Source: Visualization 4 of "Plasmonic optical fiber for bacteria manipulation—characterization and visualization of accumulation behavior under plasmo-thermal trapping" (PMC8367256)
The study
The authors print a gold-coated microstructure array (125 × 125 µm) on the tip of a 220 µm wide optical fiber, send 785 nm laser light (4.7 mW at the tip) through it to heat the array locally, and film how bacteria in the surrounding liquid behave.

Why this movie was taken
It examines fluid motion around the tip at different depths. The sample is a dense suspension of unlabelled E. coli K12 J53-1 in PBS, in a chamber about 0.36 mm deep between coverslips. Imaging is transmitted white light with no fluorescence; bacteria block or scatter light, so pixels containing them are darker. Recording is stated as 30 frames/s; playback speed of this edited file is not stated. Scale bar 100 µm. The file opens with a title card. Labels give laser state and focal plane position; the inset is a side-view drawing of the fiber with the focal plane as a dashed line. Arrows and inset are added by the authors and are not data.

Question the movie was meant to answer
How do the bacteria move around the fiber tip when the focal plane is set at different depths?

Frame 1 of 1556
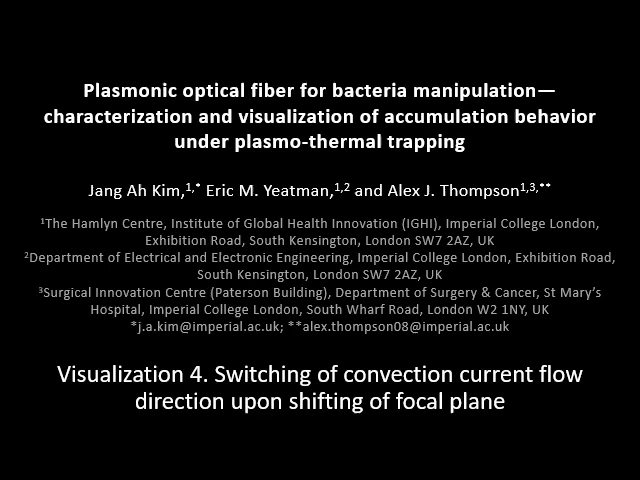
The system is a dense suspension of E. coli K-12 around a gold-patterned fiber tip. Each cell is a rod roughly 1 µm wide and 2 µm long, small enough for water viscosity to dominate its motion. PBS provides no carbon source, so the cells should hardly grow, and any swimming would draw on internal reserves. Whether this population is motile is not stated.

When the laser is on, the gold should absorb 785 nm light and warm the adjacent water. Warm water is less dense and rises, so cooler water is drawn in toward the heater and spreads outward higher up, forming a closed loop. Cells carried by this loop would act as tracers, with opposite radial directions at different depths. Thermophoresis, swimming biased by temperature and settling could add their own drift. Coordinated movement of the whole population that follows the laser and reverses with depth would point to flow, whereas swimming cells would head in many directions.

No bacteria are visible yet: this frame is a title card, so it gives no evidence of the cells' resting state, density or motility. Its wording, that convection direction switches with focal plane, is the authors' interpretation, which the coming frames must test.

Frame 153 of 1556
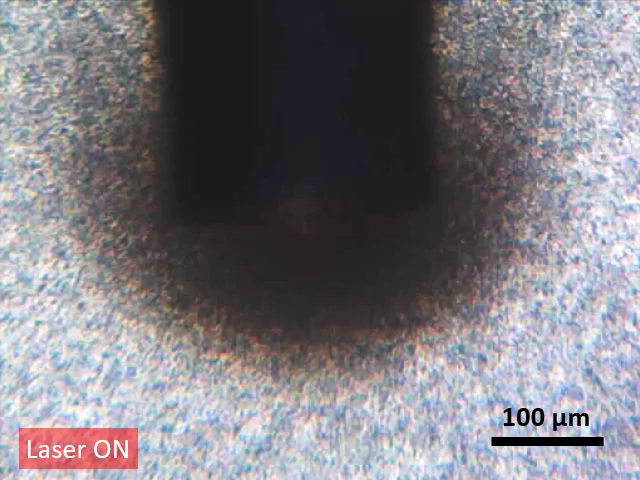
The E. coli are probably already crowded around the heated fiber tip in this first live view, taken with the laser on. A dark, rounded zone wraps the end of the fiber, reaching roughly 130 µm ahead of it and fading into a grainy suspension. It narrows along the shaft away from the tip, which fits gathering centred on the heater better than a uniform defocused fiber shadow. In the study's companion recordings the liquid ahead of an unheated tip is clear, and a similar zone builds up only after the laser comes on, so most of this darkness is probably cells stacked through the chamber depth.

Growth is an unlikely source of the crowd in PBS, so cells were probably brought in from the surroundings. Convection could deliver them, but circulating water alone would carry them out again, so something must hold them back. In related work with similar fibers, Klebsiella gathered in PBS but not in deionized water, and a non-motile species gathered as strongly as E. coli or more so, which the authors attribute to a short-range thermoelectric attraction (PMC10353699). With only one live frame, neither the build-up nor any flow direction is shown yet.

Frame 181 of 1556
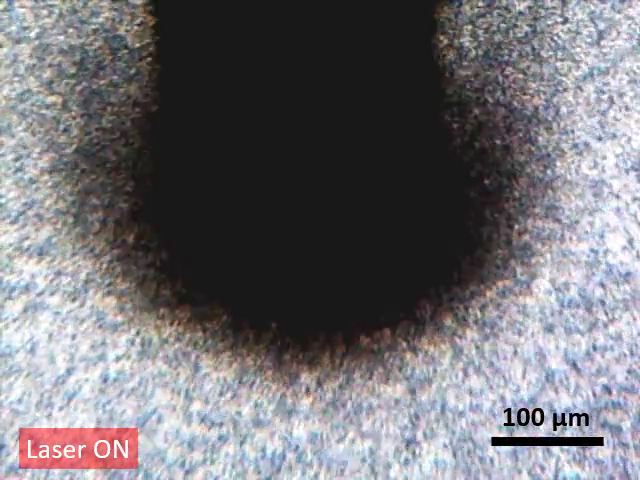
The E. coli around the crowd are being carried toward the heated tip from every visible side, while the crowd itself holds steady. Over these 28 frames the grain ahead of and beside the tip drifts inward together at about 30 µm/s (if playback is real time). That is a typical swimming speed, but independent swimmers would head in many directions, so a shared inward drift means moving water is carrying them. Meanwhile the dark zone keeps the same rounded outline, still reaching roughly 130 µm ahead of the fiber and tapering back along the shaft. Arriving cells must therefore be balanced by cells leaving, probably upward with the water, or be packed in too slowly to show within a second.

The abrupt blackening at the end is unlikely to be new accumulation: within about three frames the solid fiber and the crowd go uniformly black together while the outer rim barely moves, which fits a cut or a contrast or exposure change. At 30 µm/s, arriving cells would cover only about 3 µm in that time.

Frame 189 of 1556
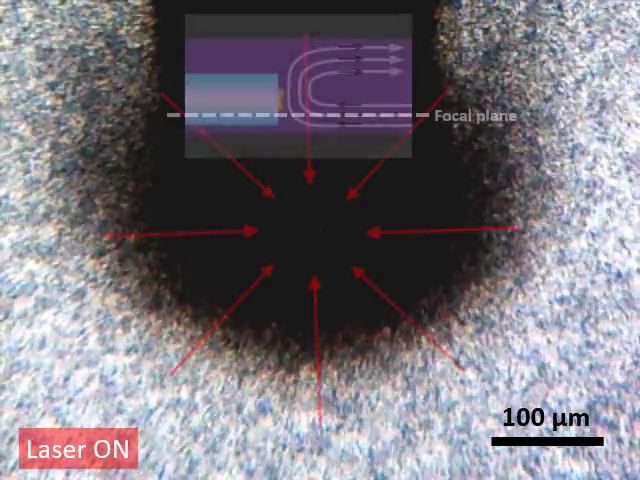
The E. coli keep flowing toward the tip over these eight frames, about a quarter of a second if playback is real time. The surrounding grain moves inward by roughly 8 µm, so the suspension is live and the drift continues at about 30 µm/s while the authors' annotations fade in over it. The dark zone keeps its rim, because even steady delivery adds too few cells in this time to shift it. The blackness also persists with the rim in place, which further supports an edit or contrast change.

The annotations propose that cells at this depth, near the lower side of the fiber, are carried inward from all around, then up past the heater and outward above it. The inward half of that loop matches the drift here. It is what buoyant warm water should do: the rising column is replaced by cooler water, and its cells, drawn in from below. Inflow at this level explains how cells reach the tip, though not what keeps them there, since the same water must leave again.

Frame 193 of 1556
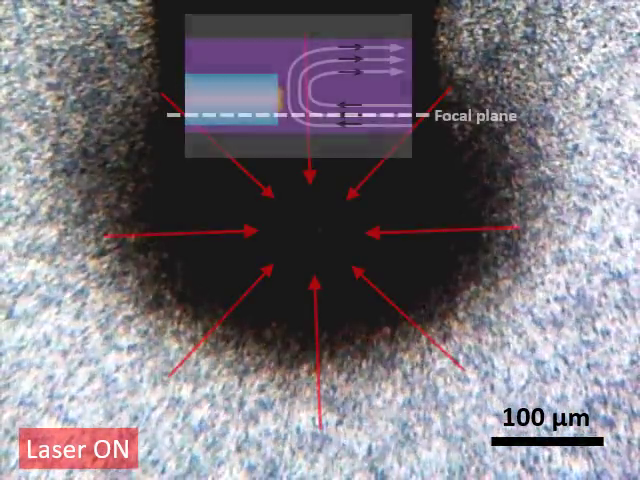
The E. coli continue inward at the same pace, shifting only about 4 µm in these four frames (0.13 s if playback is real time). That is about two body lengths, too little to notice by eye against the flicker, but the grain on all sides is displaced toward the tip together. The dark zone keeps its rim, and the changes within it come from the authors' annotations fading in.

At 30 µm/s around an object 220 µm wide, water viscosity dominates strongly: the Reynolds number is about 0.007. The current should therefore be smooth, and a cell this small has no inertia to carry it off the streamlines, so its path traces the water. A swimming E. coli could at best match this speed and would do so in its own direction. The inward order of the whole population therefore reports the water at this lower depth rather than the cells' own heading.

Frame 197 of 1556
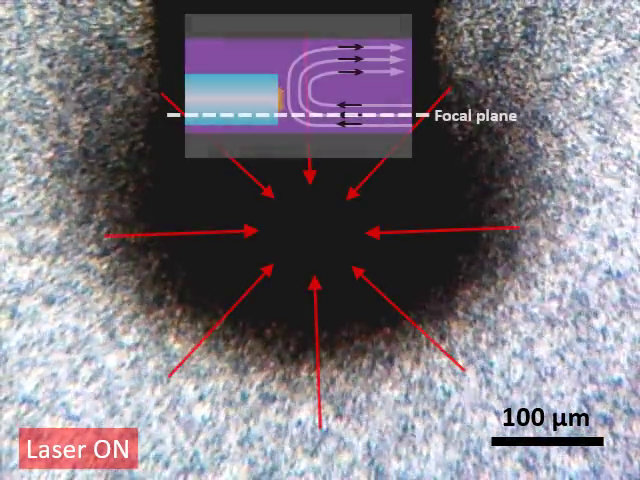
The E. coli are still being drawn toward the tip at about 30 µm/s, so these four frames (0.13 s if playback is real time) add only another 4 µm of travel. The dark zone keeps its rim and gradual edge while the authors' annotations strengthen.

A steady inflow is what the physics predicts under constant laser power. Heat diffuses roughly 100 µm through water in about a tenth of a second, whereas cells carried at 30 µm/s need about three seconds to cross the same distance. Conduction therefore sets the shape of the warm zone, and the current is probably too slow to sweep it away. The crowd should respond on the slower clock of cell transport, so its stable edge over a fraction of a second says nothing about whether cells are being kept or are passing through.

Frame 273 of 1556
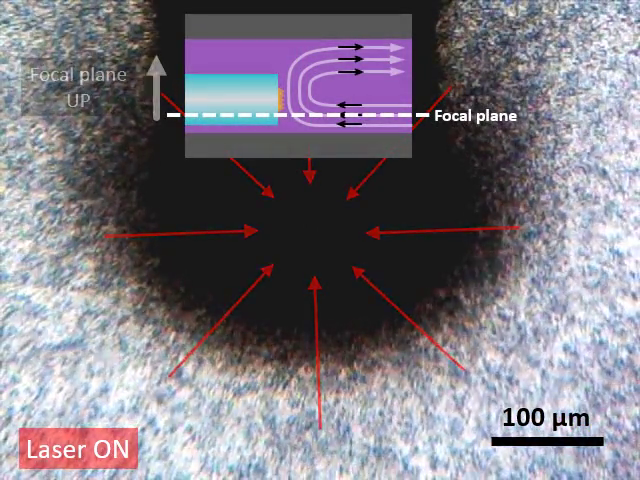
The E. coli keep streaming toward the tip while the crowd holds its extent. Over these 76 frames, about 2.5 s if playback is real time, the grain outside the rim moves inward from all visible sides at about 30 µm/s, and dark cells can be followed along a radius as they approach. The grain looks reshuffled between views 0.4 s apart because cells move more than 10 µm between them. Brownian motion would shift a cell this size less than about 1 µm, and independent swimmers would not converge, so buoyancy-driven inflow is the best explanation. Some of the grain moves much more slowly, perhaps cells lying deeper or near the lower glass, where friction holds the water back.

The grain is also slightly drawn out along lines toward the fiber, the same axis as the drift.

In this time the inflow brings in water from about 75 µm away, yet the dark rim shifts no more than its usual flicker. Most arriving cells must therefore pass on with the rising water, or be packed without widening the crowd. The authors announce a higher focal plane, but the bacterial image has not visibly refocused yet.

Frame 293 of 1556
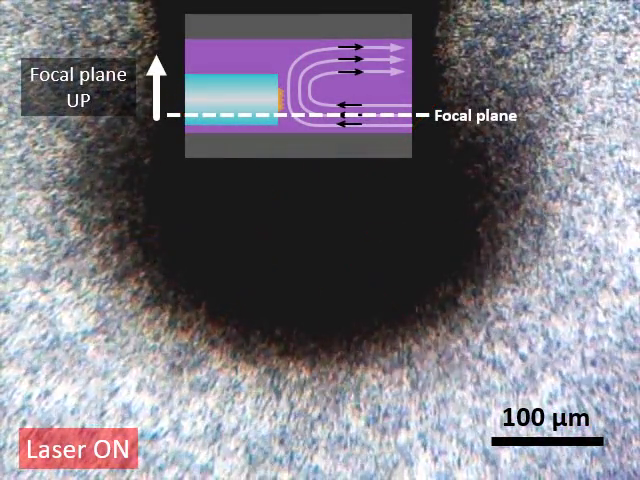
The E. coli still flow toward the tip at about 30 µm/s over these 20 frames, about 0.7 s if playback is real time, and the crowd stays essentially steady. The grain outside the rim moves inward on every visible side, roughly 20 µm in this interval, into a crowd whose extent does not change. The image has not refocused, so this is still the lower plane even though the authors announce a move upward.

With the authors' arrows faded out, the inward drift and the radial lines in the grain both remain, so neither is a by-product of the overlay. The lines cannot be simple motion blur: at 30 µm/s a cell moves only about 1 µm during a 1/30 s exposure, less than its own length. Rods lined up by the converging flow, cells overlapping along the viewing direction, or frame blending are likelier causes. The direction therefore comes from the displacement of the grain, not from the shape of the streaks.

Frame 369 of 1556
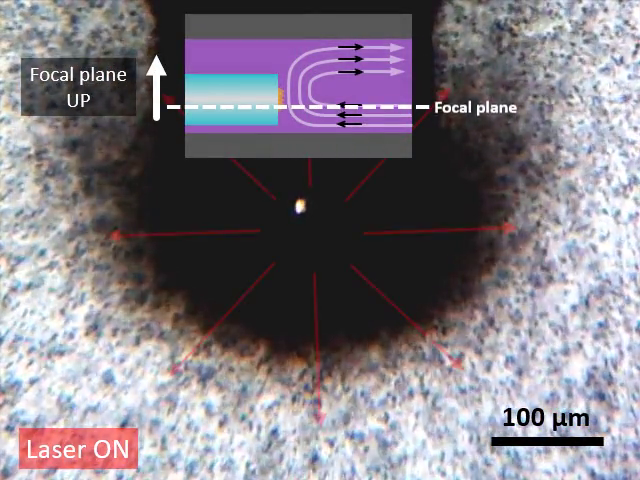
The E. coli outside the crowd reverse direction as the focus climbs: inflow gives way to outflow. Until about frame 320 the grain still moves toward the tip at about 30 µm/s. It then shows no net radial drift around frames 330–345, and by the end the cells move away from the tip on every visible side at about 20 µm/s (if playback is real time). The grain changes at the same moment from fine texture to compact specks about 5 µm across, and the fiber edges sharpen, so a quick refocus brought another layer of cells into view. The laser is labelled on throughout, so this is a change of depth, not a response to switching off the heat.

Inward transport below and outward transport above are the two limbs of one convection loop, as rising warm water requires. The authors' drawing lags behind: it still places the plane among the inward arrows when the cells already flow outward, although their new outward arrows match the drift.

The dark zone keeps nearly the same reach ahead of the tip. Transmitted light sums blocking through the whole chamber, so a steady outline is expected whichever layer is in focus.

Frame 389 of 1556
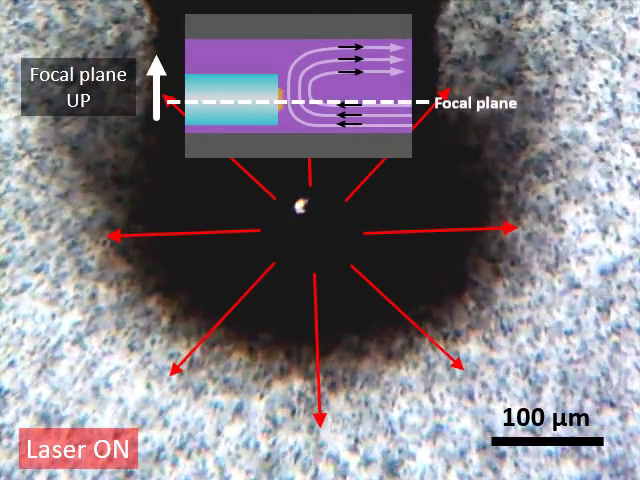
The E. coli are now carried steadily outward from the heater on all visible sides, at about 20 µm/s (if playback is real time). The focal plane has left the inflow, and in the drawing it now sits just above the inward arrows, near the fiber axis. The authors' outward arrows, now fully drawn, agree with this drift. Cells outside the rim appear as compact specks, and they look reshuffled between views only because they travel several micrometres between them; over shorter steps the same specks persist and move away together.

Speed here is lower than in the inflow below. Near the level where the loop turns, sideways flow must pass through zero, so a plane only a little above it should show slow outflow, and the flow should strengthen higher up.

The crowd's reach barely changes over about 0.7 s, so cells are leaving its neighbourhood at this depth without visibly shrinking it. Cells arriving below probably replace them, or most of the crowd is held closer to the heater than the moving water.

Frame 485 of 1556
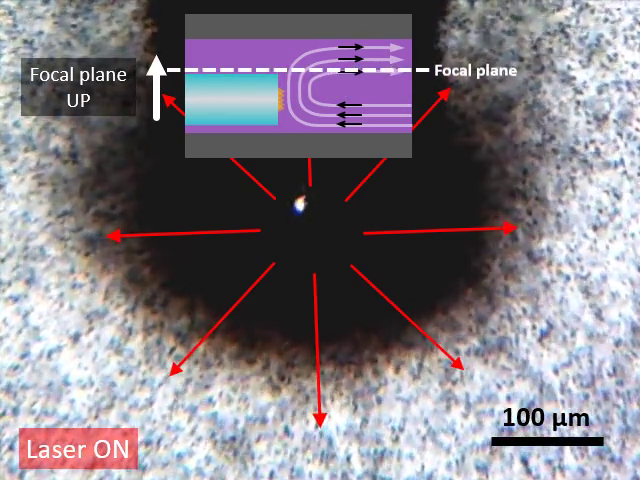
The E. coli move outward faster as the focus rises into the upper limb of the loop. In the drawing, the plane climbs about 120 µm, if it is to scale, to just above the fiber on the lowest outward arrow. Over the same time the specks' drift away from the tip strengthens from about 20 to 28 µm/s (if playback is real time), on every visible side, and dark specks can be followed outward for more than 50 µm. This is what a loop predicts: sideways flow is weakest at its turning level and grows toward the middle of the outward layer.

The outflow is only a little slower than the inflow below. The drawing shows more liquid above the fiber than below it, so the same volume of water could return outward through a thicker and slightly slower layer.

Beside the tip, distinct specks now overlie a soft grey margin, while the black core keeps nearly the same reach. Cells in this plane are probably sparse enough to resolve, with much of the darkness coming from crowded cells or fiber shadow at other depths. The softer margin therefore more likely reflects refocusing than dispersal.

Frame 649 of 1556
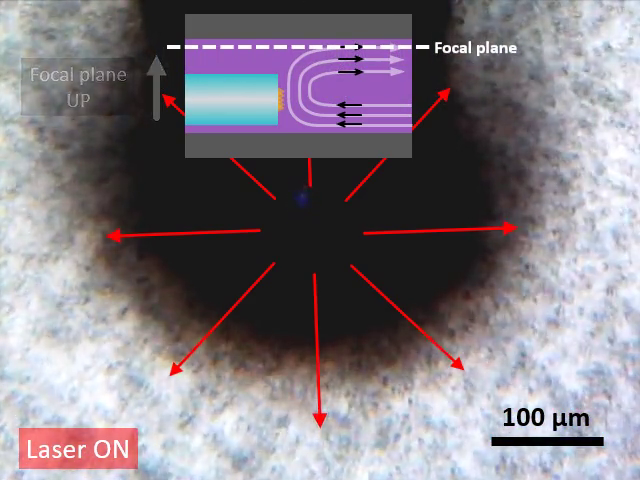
The E. coli keep moving outward but slow down as the focus nears the upper coverslip, where friction with the glass holds the water back. Up to about frame 545 they travel away from the tip at about 27 µm/s (if playback is real time). By frames 545–600, with the plane about 30–50 µm below the glass if the drawing is to scale, this falls to about 19 µm/s. Cells beside the tip appear there as finer, crisper specks about 4 µm across. This is near single-cell size, so the larger specks lower down were probably often blurred cells rather than clumps.

The specks then dissolve into soft mottling and only partly return, while the mottling itself still drifts outward. Cells below the focus are therefore still being carried off, and they are unlikely to have dispersed that fast with the laser on. The focus more probably overshot into the glass or a cell-poor layer, then backed off slightly.

The dark core barely changes its reach ahead of the tip while its margin softens, so the crowd shows no sign of being dispersed. Most of that darkness probably arises below this plane.

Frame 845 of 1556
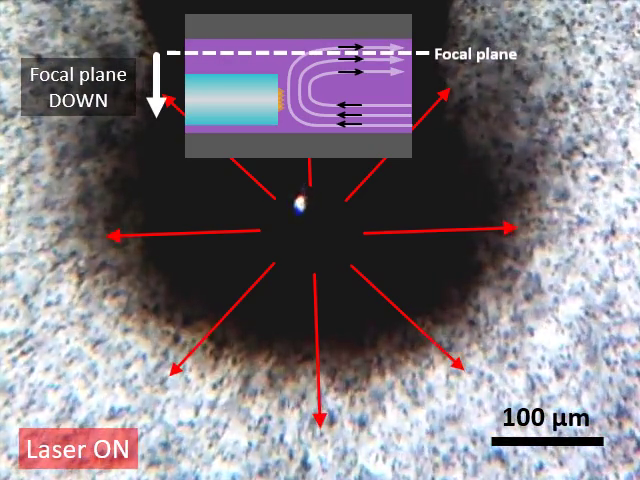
The E. coli speed up outward as the focus backs away from the upper glass into the warm outward limb. For the first two and a half seconds or so (if playback is real time), the plane stays put: only sparse fine specks show over soft mottling, and they drift away from the tip at about 19 µm/s. As the plane then descends about 30 µm, if the drawing is to scale, dark specks 4–5 µm across crowd the view and their outward drift rises to about 27 µm/s. This is wall friction in reverse of the ascent: water at the glass must be still, so the current strengthens with distance from it.

The specks' return with the laser still on supports focus, not dispersal, as the cause of their earlier thinning. Cells may be scarcer near the glass, or part of the focal depth simply lay inside it.

The dark core keeps nearly the same reach, so the crowd near the heater shows no clear gain or loss even as cells stream outward above it.

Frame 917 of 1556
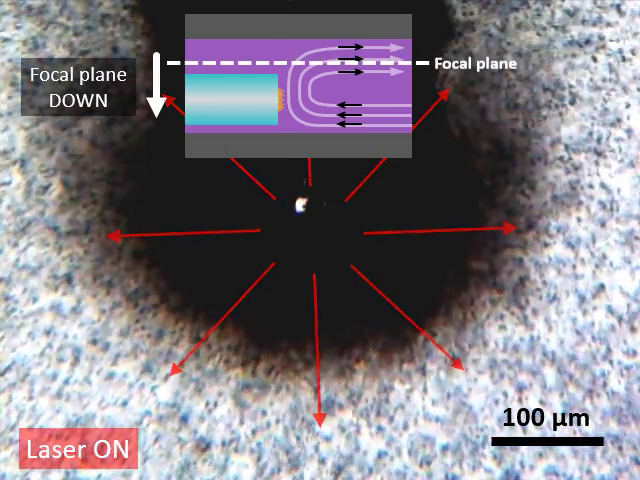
The E. coli are still carried outward as the focus sinks through the middle of the upper limb, at about 25 µm/s (if playback is real time). If the drawing is to scale, the plane descends about 40 µm, from roughly 55 to 90 µm below the upper coverslip, leaving it about 40 µm above the fiber. Specks beyond the rim move away from the tip on every visible side, so the flow persists while the authors' outward arrows fade. The speed is slightly below that a moment earlier and higher up, so the plane has probably passed the fastest part of the outflow and is heading back toward the turning level.

Ahead of the tip, the black core fills slightly into its soft margin while the outer edge barely moves. As the focus nears the fiber, sharper imaging explains this better than fresh recruitment, particularly at a level where cells are leaving. The crowd itself therefore looks stable over about 2.4 s, which fits either retention or replacement of departing cells.

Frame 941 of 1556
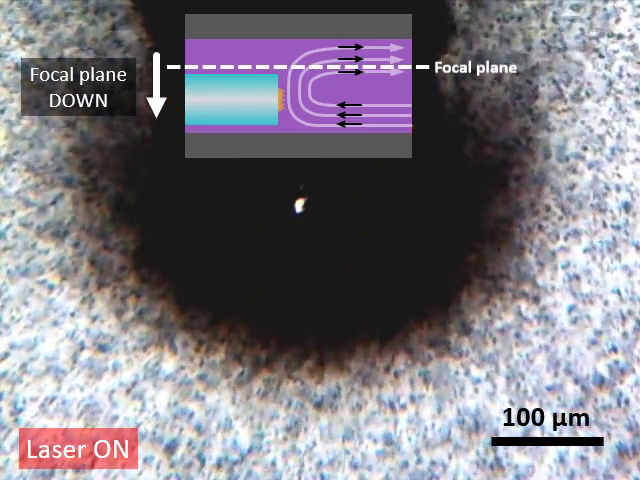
The E. coli move outward more slowly as the focus drops lower in the upper limb, to about 20 µm/s from about 25 µm/s just before (if playback is real time). If the drawing is to scale, the plane falls about 15 µm, to roughly 30 µm above the fiber, over about 0.8 s. With the authors' arrows gone, the compact specks ahead of and beside the tip still share one direction, away from the heater. The slowing fits a plane approaching the level where the loop turns and sideways flow must vanish.

Cells this small follow the water without lag, so the change in speed reports a different layer of the current rather than a change in the cells or the heat. A drift of 20 µm/s moves a cell well under its own length in one 1/30 s exposure, which is why the specks stay compact while they travel.

The crowd's margin changes only slightly, consistent with refocusing, so neither gain nor dispersal is evident.

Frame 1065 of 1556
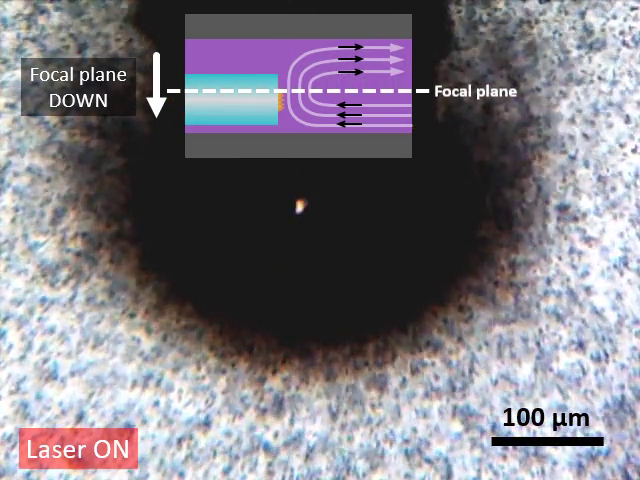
The E. coli lose most of their outward motion as the focus sinks beside the upper part of the heater, toward the level where the loop turns. If the drawing is to scale, the plane descends about 90 µm in 4 s (assuming real-time playback), from above the fiber to just over its axis. Over the first half, cells still move away from the tip at roughly 15 µm/s; by the second half the typical drift is only about 6 µm/s, though most of the field still moves outward. Cells at any one moment now differ in speed, probably because the focal depth takes in both outward-moving water above and slower water below.

This gradual slowing is the expected approach to the turnover, where water rises past the heater and hardly moves sideways. On the way up this level was crossed so quickly that the stages were not visible. No inflow has appeared yet.

The dark core keeps nearly the same reach while its margin fluctuates, so the crowd shows neither recruitment nor dispersal.

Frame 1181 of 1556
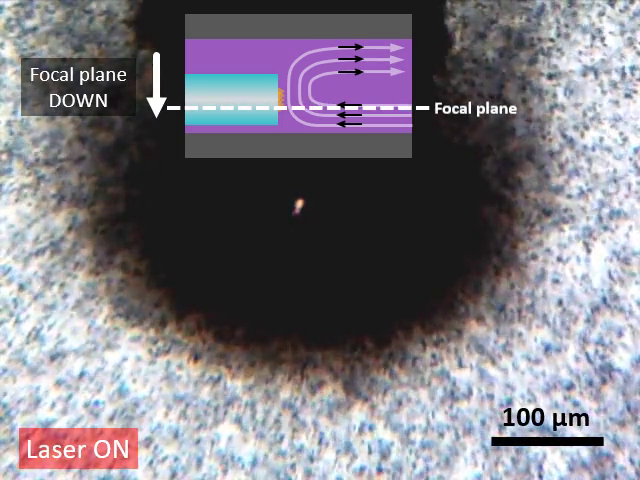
The E. coli are now sampled at the turning level of the loop, where they have almost no common sideways motion. If the drawing is to scale, the plane descends about 70 µm in 3.9 s (assuming real-time playback), crossing the fiber axis. Net radial drift is about 3 µm/s outward at first and indistinguishable from zero in the second half, on all sides of the crowd. Specks there hover and wander rather than stream. The drawing already places the plane on the uppermost inward arrow at the end, so it puts the turnover slightly too high, or the focus is not exactly where it is drawn.

This stagnant layer is the strongest sign that one circulation links the levels: sideways flow must pass through zero between outflow and inflow, with the heat still on.

The dark core keeps nearly the same reach while its grey shoulder fluctuates, which fits refocusing better than recruitment. Settling could hardly hold cells there: a cell this size sinks at roughly 0.1 µm/s, so even slow circulation should overwhelm it except close to the lower glass. Thermophoresis or sticking remain possible.

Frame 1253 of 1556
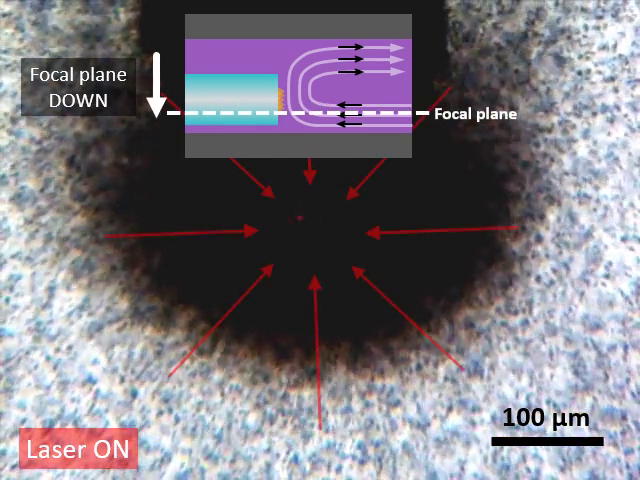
The E. coli begin to flow back toward the heater as the focus enters the lower limb of the loop. If the drawing is to scale, the plane descends only about 20 µm in 2.4 s (assuming real-time playback). In that time the cells outside the rim change from near rest, about 2 µm/s inward, to a clear inward drift of roughly 10–17 µm/s on almost every side. The direction is opposite to that seen above the turning level, with the laser labelled on throughout, so depth alone has reversed it.

The authors' new inward arrows appear only at the end, after the drift has already turned, and they agree with it. Short radial elongations along the crowd's edge share the same axis.

The core's reach stays within its usual fluctuation. Cells are again being delivered at this level, so the crowd is either passing them on upward with the rising water or adding them too slowly to show in a few seconds.

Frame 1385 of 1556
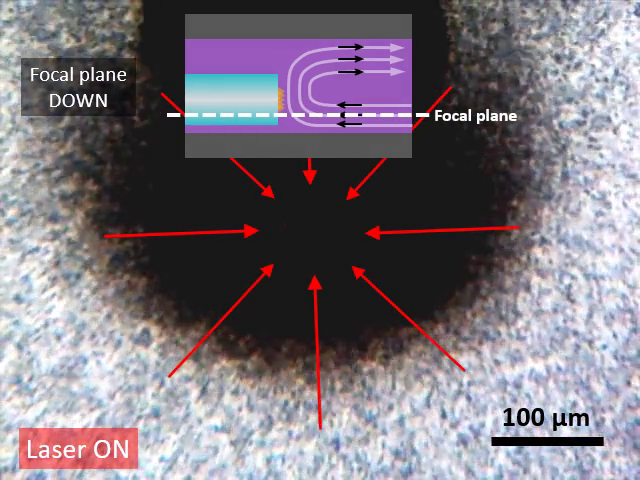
The E. coli accelerate toward the heater as this lower layer comes into focus. If the drawing is to scale, the plane sinks less than about 10 µm in 4.4 s (assuming real-time playback), yet the inward drift strengthens from about 17 to 25 and then about 31 µm/s, on all visible sides. That equals the speed at the first lower plane, so the current has returned with the depth rather than faded with time. So large a change over so small a drawn step suggests that the real focus moves farther than the drawing shows.

Short streaks aimed at the tip on one forward flank lie along the drift, and cells can be followed inward along them. Inflow faster than the 25–28 µm/s outflow above fits water squeezed through the thinner layer under the fiber.

The grey shoulder beside the tip darkens somewhat while the crowd's forward reach stays the same, so refocusing explains this as well as recruitment does.

